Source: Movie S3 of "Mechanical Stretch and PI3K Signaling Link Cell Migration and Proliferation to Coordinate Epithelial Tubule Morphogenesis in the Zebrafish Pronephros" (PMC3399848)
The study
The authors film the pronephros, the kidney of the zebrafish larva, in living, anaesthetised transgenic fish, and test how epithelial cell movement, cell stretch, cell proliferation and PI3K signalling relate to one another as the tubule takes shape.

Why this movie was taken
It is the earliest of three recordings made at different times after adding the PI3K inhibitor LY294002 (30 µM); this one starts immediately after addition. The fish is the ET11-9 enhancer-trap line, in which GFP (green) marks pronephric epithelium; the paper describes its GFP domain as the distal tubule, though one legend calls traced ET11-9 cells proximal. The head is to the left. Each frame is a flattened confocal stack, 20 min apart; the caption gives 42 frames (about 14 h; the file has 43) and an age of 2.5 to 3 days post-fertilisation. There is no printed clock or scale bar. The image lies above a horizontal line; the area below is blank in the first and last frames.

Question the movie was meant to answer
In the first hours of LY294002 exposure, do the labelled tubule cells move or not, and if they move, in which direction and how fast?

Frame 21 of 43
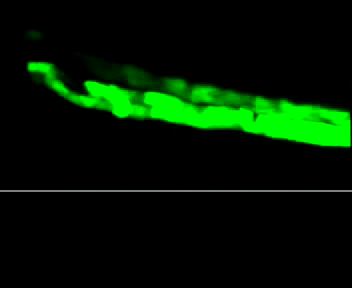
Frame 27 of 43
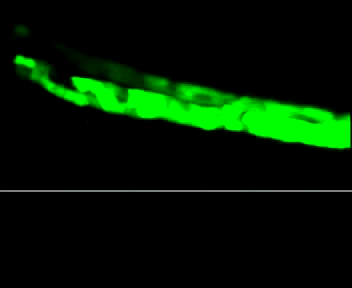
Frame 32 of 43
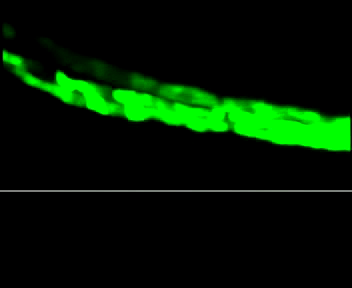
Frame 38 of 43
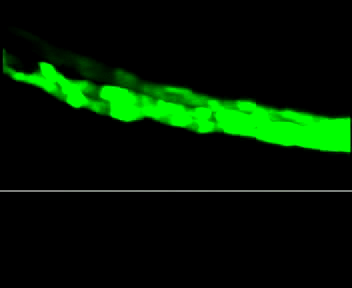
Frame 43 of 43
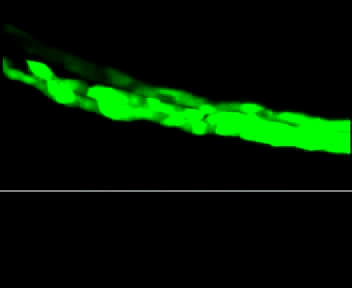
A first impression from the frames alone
A compact bright patch stops and drifts slightly tailward while the epithelium around it keeps moving headward. Seen: the patch travels headward until about frame 37-38. It then stands still or slips slightly tailward through frame 43, while the loop, the front edge of the near tubule and the cleft continue headward. The neighbouring slit also continues headward and comes to lie partly beneath the patch, with a darker hollow between them by frame 43. Inference: locally opposed movement is hard to get from whole-fish drift. A cell or group may have lost its coupling to the sheet, for example by extrusion, detachment or anchorage to still tissue. Roll, or brightness passing from one cell to another, could mimic it.

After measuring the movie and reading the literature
One bright kidney patch briefly lags its neighbours
In the last two hours of one film, while the whole kidney tubule is slowing down, one bright patch on its outer edge stops and spreads a few pixels tailward; this looks more like a change of shape or overlap in a flattened, compressed image than a cell breaking loose.

The pronephric tubule migrates headward as a sheet, faster at its front than at its rear. The first reader saw one bright patch stop and slip tailward near the end of Movie S3 and suggested that a cell had lost its coupling. The count is one patch in one fish, and none in five other movies, with no vehicle control.

First, what speaks against it. An independent measurement, dense optical flow, assigns the patch about -2.5 px, headward, over frames 38-43; it may smooth over so small a feature and was not validated on one. Template tracking gives a net tailward displacement of only about 1.5 px, after a peak near 3 px and a return in frame 43. The source grid is about 2 px.

What is seen is relative motion. The patch's head-side edge reaches about x=236 by frames 37-38, then sits at 239-241; its tail-side edge moves from 256 to 263, confirmed at three thresholds. Meanwhile the cleft moves headward about 8 px, the small round patch ahead about 7, and the slit's left end behind about 6.

Three facts shrink this. Everything is slowing: flow at x=250 falls from -12 to -8 to -2.5 px per five frames, and tissue behind the patch moves only 2-3.5 px at the end. So "keeps moving" holds well ahead of the patch and weakly behind. The compact patch is what remains when the rear of a longer streak dims over frames 36-40, and it then widens tailward: a shape or brightness change before a displacement. The file is saturated and block-compressed, with edges clustered at 16-px boundaries; the patch's edges stall near two of them. The blocks are not frozen and the tail edge later crosses a boundary, so compression may exaggerate the stall but hardly creates all of it.

My reading, inferred at about 55%, is shape change of one or a few bright cells in a slowing, stretching sheet. Overlap, roll or compression alone is the main rival (30%). Detachment or extrusion is weak (8%): the patch stays joined to the tubule and the film ends. Division and corpuscle-of-Stannius extrusion are less likely. Mechanism is untested; nuclei and unflattened stacks would be needed.

The paper does not report this. Fig. 3I-J, its only panels from this movie by legend, show earlier frames; other figures were judged by legend only. The image frame may also move relative to the fish, since a faint unidentified spot travels with the loop. What is left as new is small: a single stall of about 100 minutes.

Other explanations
1. Apparent only: brightness passing between overlapping near and far tubule cells, slight roll, and block pinning (about 30%). For: block-boundary excess, saturation, merged tubules here, outline dropping inward just behind the patch, flow not showing a reversal. Against: the tail shoulder crosses a block boundary and moves 6-8 px at three thresholds. Roll could not be tested without z.
2. Extrusion, detachment or anchorage (about 8%). For: compact bulge, notch and later a darker hollow behind it, opposed edge motion. Against: still joined to the outline at frame 43, no fragmentation seen, movie ends.
3. Mitotic rounding then flattening (about 5%). For: compact then elongating. Against: no two daughters resolved; the paper reports strongly reduced BrdU incorporation in LY294002.
4. Corpuscle of Stannius leaving the tubule (about 2%). For: known live extrusion of distal tubule cells on the dorsal side. Against: separate by 50 hpf in about 70% of animals, arises at the posterior end of the distal-early segment, and here the bright area travelled with the sheet until frame 37.
5. Whole-fish drift as sole cause: rejected, because features move differently in the same frames. The image frame may not be fixed to the fish: a faint spot of unknown identity moves from x=101 to 18 over frames 1-28 while the loop tip moves 102 to 13. If that spot is a fixed skin cell, much of the headward movement is drift; if it is kidney, nothing follows. "Stationary" therefore applies to the image only.

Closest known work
Nearest: PMC3399848 (opened; source). Same: tissue, headward collective migration, head-to-tail stretch, protrusive individual cells. Differs: its reversals are collective and follow obstruction or washout. PMC6250424 (opened at passages): live extrusion of distal tubule cells forming the corpuscles of Stannius; earlier, many cells, other place. PMC4092191 (opened at passages): collective migration after laser injury; no lone stalled cell in the passages returned. PMC5069491 (abstract opening only): caudal movement of nephron segments, not single cells. What is left as new: only that one bright patch in one fish stalled for about 100 min amid moving tissue.

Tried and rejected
Frozen codec blocks: rejected as a simple freeze, but pinning at block edges is not rejected. Drift as sole cause: rejected. Dense flow: did not show the reversal, inconclusive for so small a patch and without a positive control. Dividing cells in S13 as a comparison: inconclusive by eye. Same event in other movies: 0 of 5. Threshold 230 for the shoulder: unstable. Micrometre conversion not attempted because no scale-bar length was found in the text read.

